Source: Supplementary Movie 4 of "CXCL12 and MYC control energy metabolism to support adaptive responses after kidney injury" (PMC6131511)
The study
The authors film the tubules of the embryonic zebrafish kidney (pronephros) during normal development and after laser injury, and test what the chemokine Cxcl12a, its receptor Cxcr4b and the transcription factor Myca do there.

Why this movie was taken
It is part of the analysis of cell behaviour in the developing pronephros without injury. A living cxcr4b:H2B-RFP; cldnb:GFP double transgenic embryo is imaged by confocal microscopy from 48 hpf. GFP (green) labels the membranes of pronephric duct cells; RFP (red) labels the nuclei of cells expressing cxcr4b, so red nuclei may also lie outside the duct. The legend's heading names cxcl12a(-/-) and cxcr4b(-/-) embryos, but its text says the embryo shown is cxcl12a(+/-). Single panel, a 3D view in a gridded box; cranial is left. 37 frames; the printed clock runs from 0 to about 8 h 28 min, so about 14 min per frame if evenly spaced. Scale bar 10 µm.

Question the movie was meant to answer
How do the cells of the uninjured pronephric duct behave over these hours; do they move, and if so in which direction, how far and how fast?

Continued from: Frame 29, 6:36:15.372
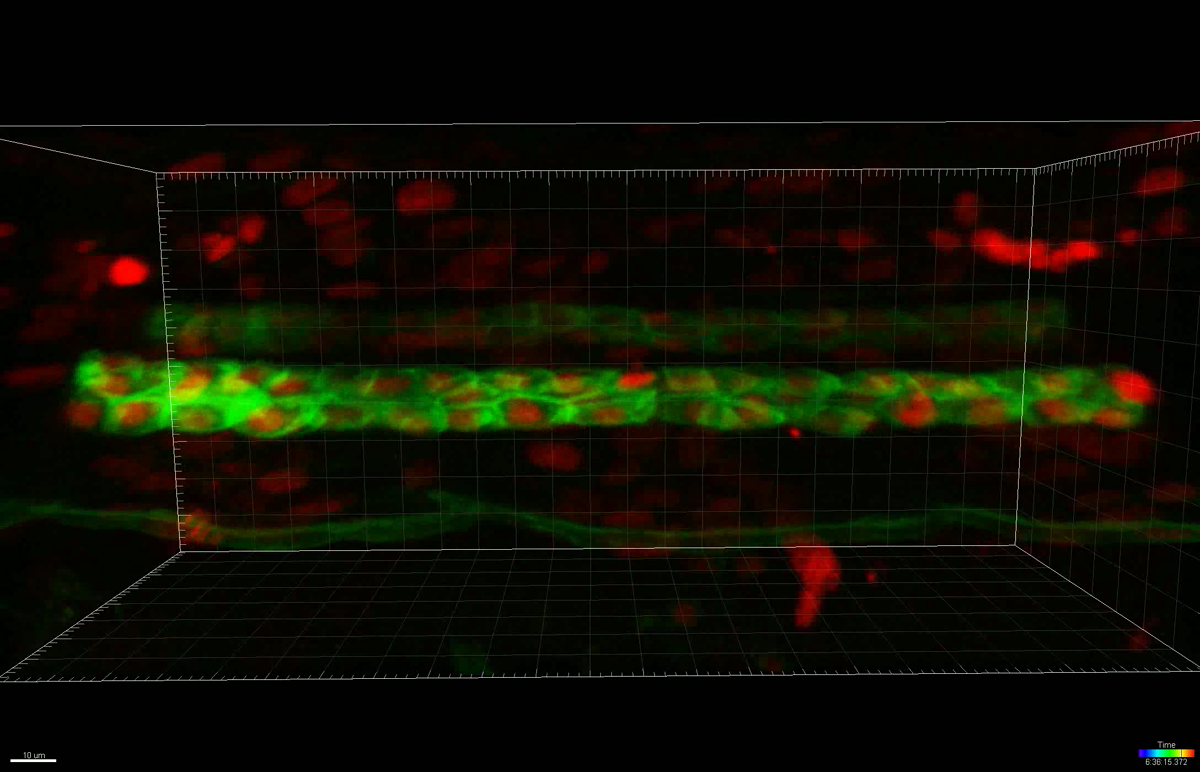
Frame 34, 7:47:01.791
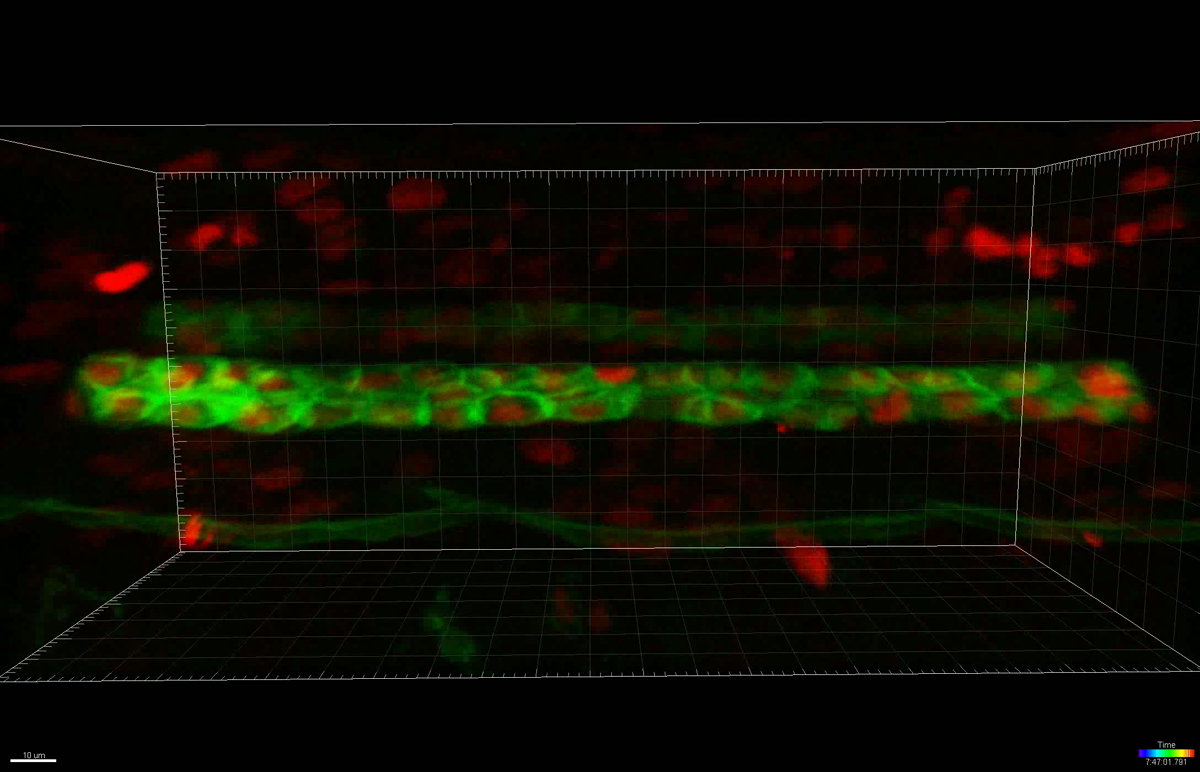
The duct epithelium keeps sliding headward as one closed tube, and the followers again outpace the front. Over 71 min, caudal nuclei advance about 4.5–5 µm and mid-duct nuclei about 3–3.5 µm, while cranial ones, including the strongly GFP-labelled group, move about 2–2.5 µm. Surrounding nuclei drift cranially by only about 1 µm, leaving a net of roughly 3 µm/h caudally and 1–1.5 µm/h at the front. Spacing along the visible duct shrinks by nearly 2%, the strongest compaction so far. It brings the tube back almost to its starting spacing. Followers may be pushing into slower leaders, but the opposite duct shows the same gradient, so a trunk-wide deformation is also possible; neighbours still keep their order.

The bright caudal nucleus is now enclosed by GFP membrane, with another nucleus behind it, confirming that follower duct cells are moving into view.

The large strand-side cell loses its tail within one time point and stays nearly in place, so I would withdraw the squeezing interpretation: a brief overlapping cell or protrusion fits better. Beyond the opposite duct, the caudal RFP-bright chain loosens into separate nuclei, while the bright cranial nucleus alternates between two-lobed and bean-shaped outlines.

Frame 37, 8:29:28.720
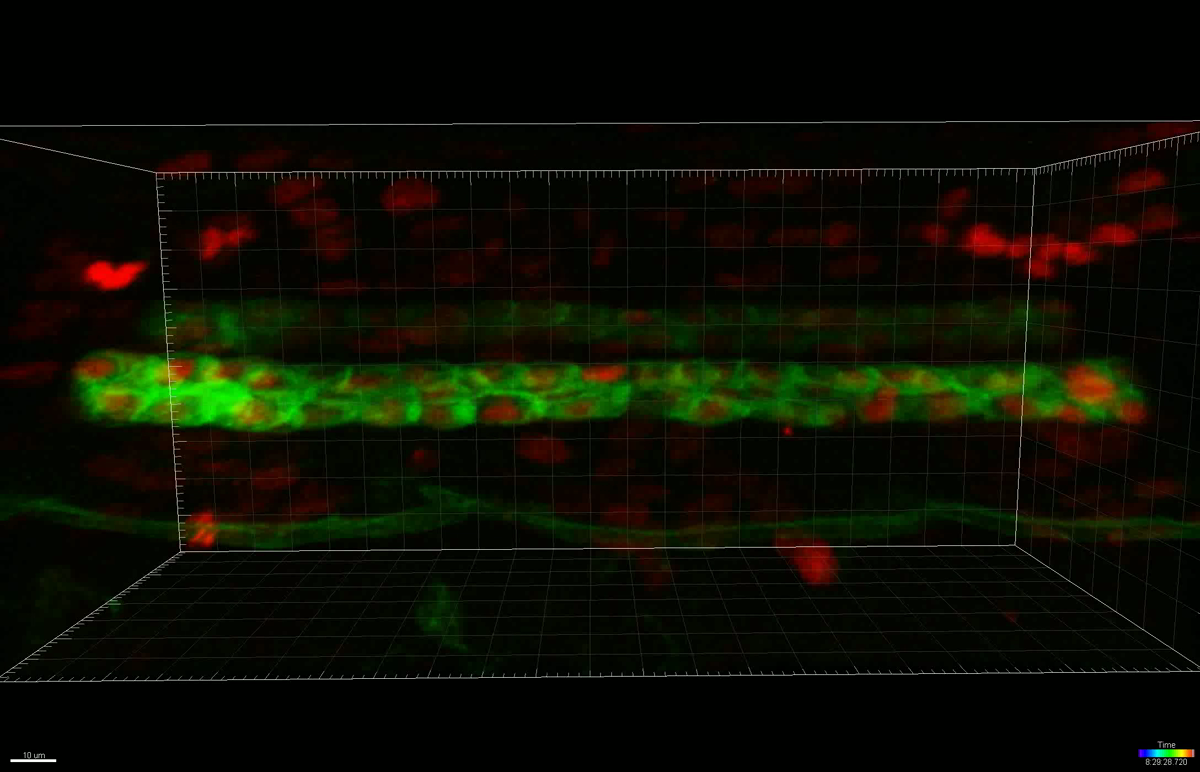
The duct epithelium still moves headward as one closed tube, with the caudal part slightly ahead. Over 42 min, cranial nuclei advance about 1.5 µm, mid-duct nuclei about 2 µm and the most caudal ones about 3 µm, while outside nuclei drift cranially by up to 1.5 µm. The net pace is about 1–2.5 µm/h, with neighbours in order. The speck beside the duct moves about 1 µm caudally as nuclei advance past it, so it does not travel with the epithelium.

Adding the net steps, the duct has moved roughly 15–20 µm in 8.5 h, about 2 µm/h. Uninjured duct cells therefore migrate cranially and collectively with one cxcl12a copy. The opposite duct has also moved headward throughout, by about as much, so the migration is bilateral. The driving force, such as basal crawling or a response to urine flow, cannot be seen.

The bright cranial nucleus beyond the opposite duct bends again into a two-lobed shape, fitting a deforming leukocyte nucleus, though two overlapping nuclei are possible. The irregular nucleus on the probable lateral line shifts about 1–2 µm caudally, against the drift, so it probably moves independently.

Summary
The pronephric duct is an epithelial tube that carries urine caudally while its cells reclaim solutes. In this uninjured embryo the duct cells moved the opposite way, toward the head, as a continuous sheet. The whole visible length had begun to shift by 0:28, moved fastest between 0:28 and 1:53, and continued until 8:29. The opposite duct moved headward in step. Labelled nuclei kept their order and the tube showed no gap, so junctions probably held while cells slid along their surroundings. The front led until about 3:04, stretching the visible duct by nearly 4%; the lead faded by 4:14, and followers then outpaced the front and brought new cells into view caudally. By the end the original spacing was restored.

H2B-RFP marks cells with present or recent cxcr4b promoter activity, not receptor signalling. It fades by about 60% inside and outside the duct, as bleaching would do, so the fading does not show falling expression. RFP-bright cells outside the duct behaved separately: groups beyond the opposite duct rearranged, brief appearances suggest passing blood cells, and one lobed nucleus travelled along a GFP strand, probably the lateral line. A large cell on the strand side changed shape but moved little beyond the tissue drift.

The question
Yes, uninjured duct cells move cranially and collectively. Nuclei followed through the frames shift about 32 µm in total, nearly the same in the cranial, middle and caudal duct. Nuclei outside the duct and the GFP strand shift about 10–16 µm the same way, leaving roughly 15–20 µm of net migration, or about 2 µm/h, with an early peak of 4–5 µm/h in the cranial and middle duct. Other work reports pronephric rates from about 2 to over 6 µm/h, depending on segment and stage [PMC3399848].

The movie answers direction clearly, but distance and speed only partly, because whole-embryo drift is between a third and a half of the raw shift and perspective complicates comparison between depths. One embryo, reportedly cxcl12a(+/-), cannot show whether Cxcl12a or Cxcr4b is required, nor what drives the movement.

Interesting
First, neighbouring duct nuclei carry persistently different RFP levels yet travel together. Cells with more cxcr4b might lead, or the difference might be irrelevant to movement. I am confident of the variation, not its meaning; histone-RFP is stable, and it bleaches. Mosaic cxcr4b-null cells and a live Cxcr4b-turnover sensor would test this.

Second, the duct first lengthens by nearly 4% and then shortens by about as much, and the opposite duct shows the same change from cranial lead to caudal lead. Faster movement may start cranially and spread to followers, as expected of cells linked by junctions. Alternatively, the whole trunk may deform, since both ducts share the pattern. Membrane segmentation over a longer duct region, corrected with fixed landmarks along the axis, would separate these; laser cuts could reveal tension early and compression later.

Third, beyond the opposite duct, a bright cranial nucleus switches repeatedly between compact and two-lobed shapes, while the caudal group rearranges between chains and clumps. Some may be leukocytes, though vascular or other resident cells are possible, and overlap could mimic lobes. Identity is uncertain, and so is whether they lie dorsal or ventral to the ducts. Macrophage, neutrophil and endothelial reporters, with faster imaging, would distinguish them; depleting macrophages would test any influence on duct migration.

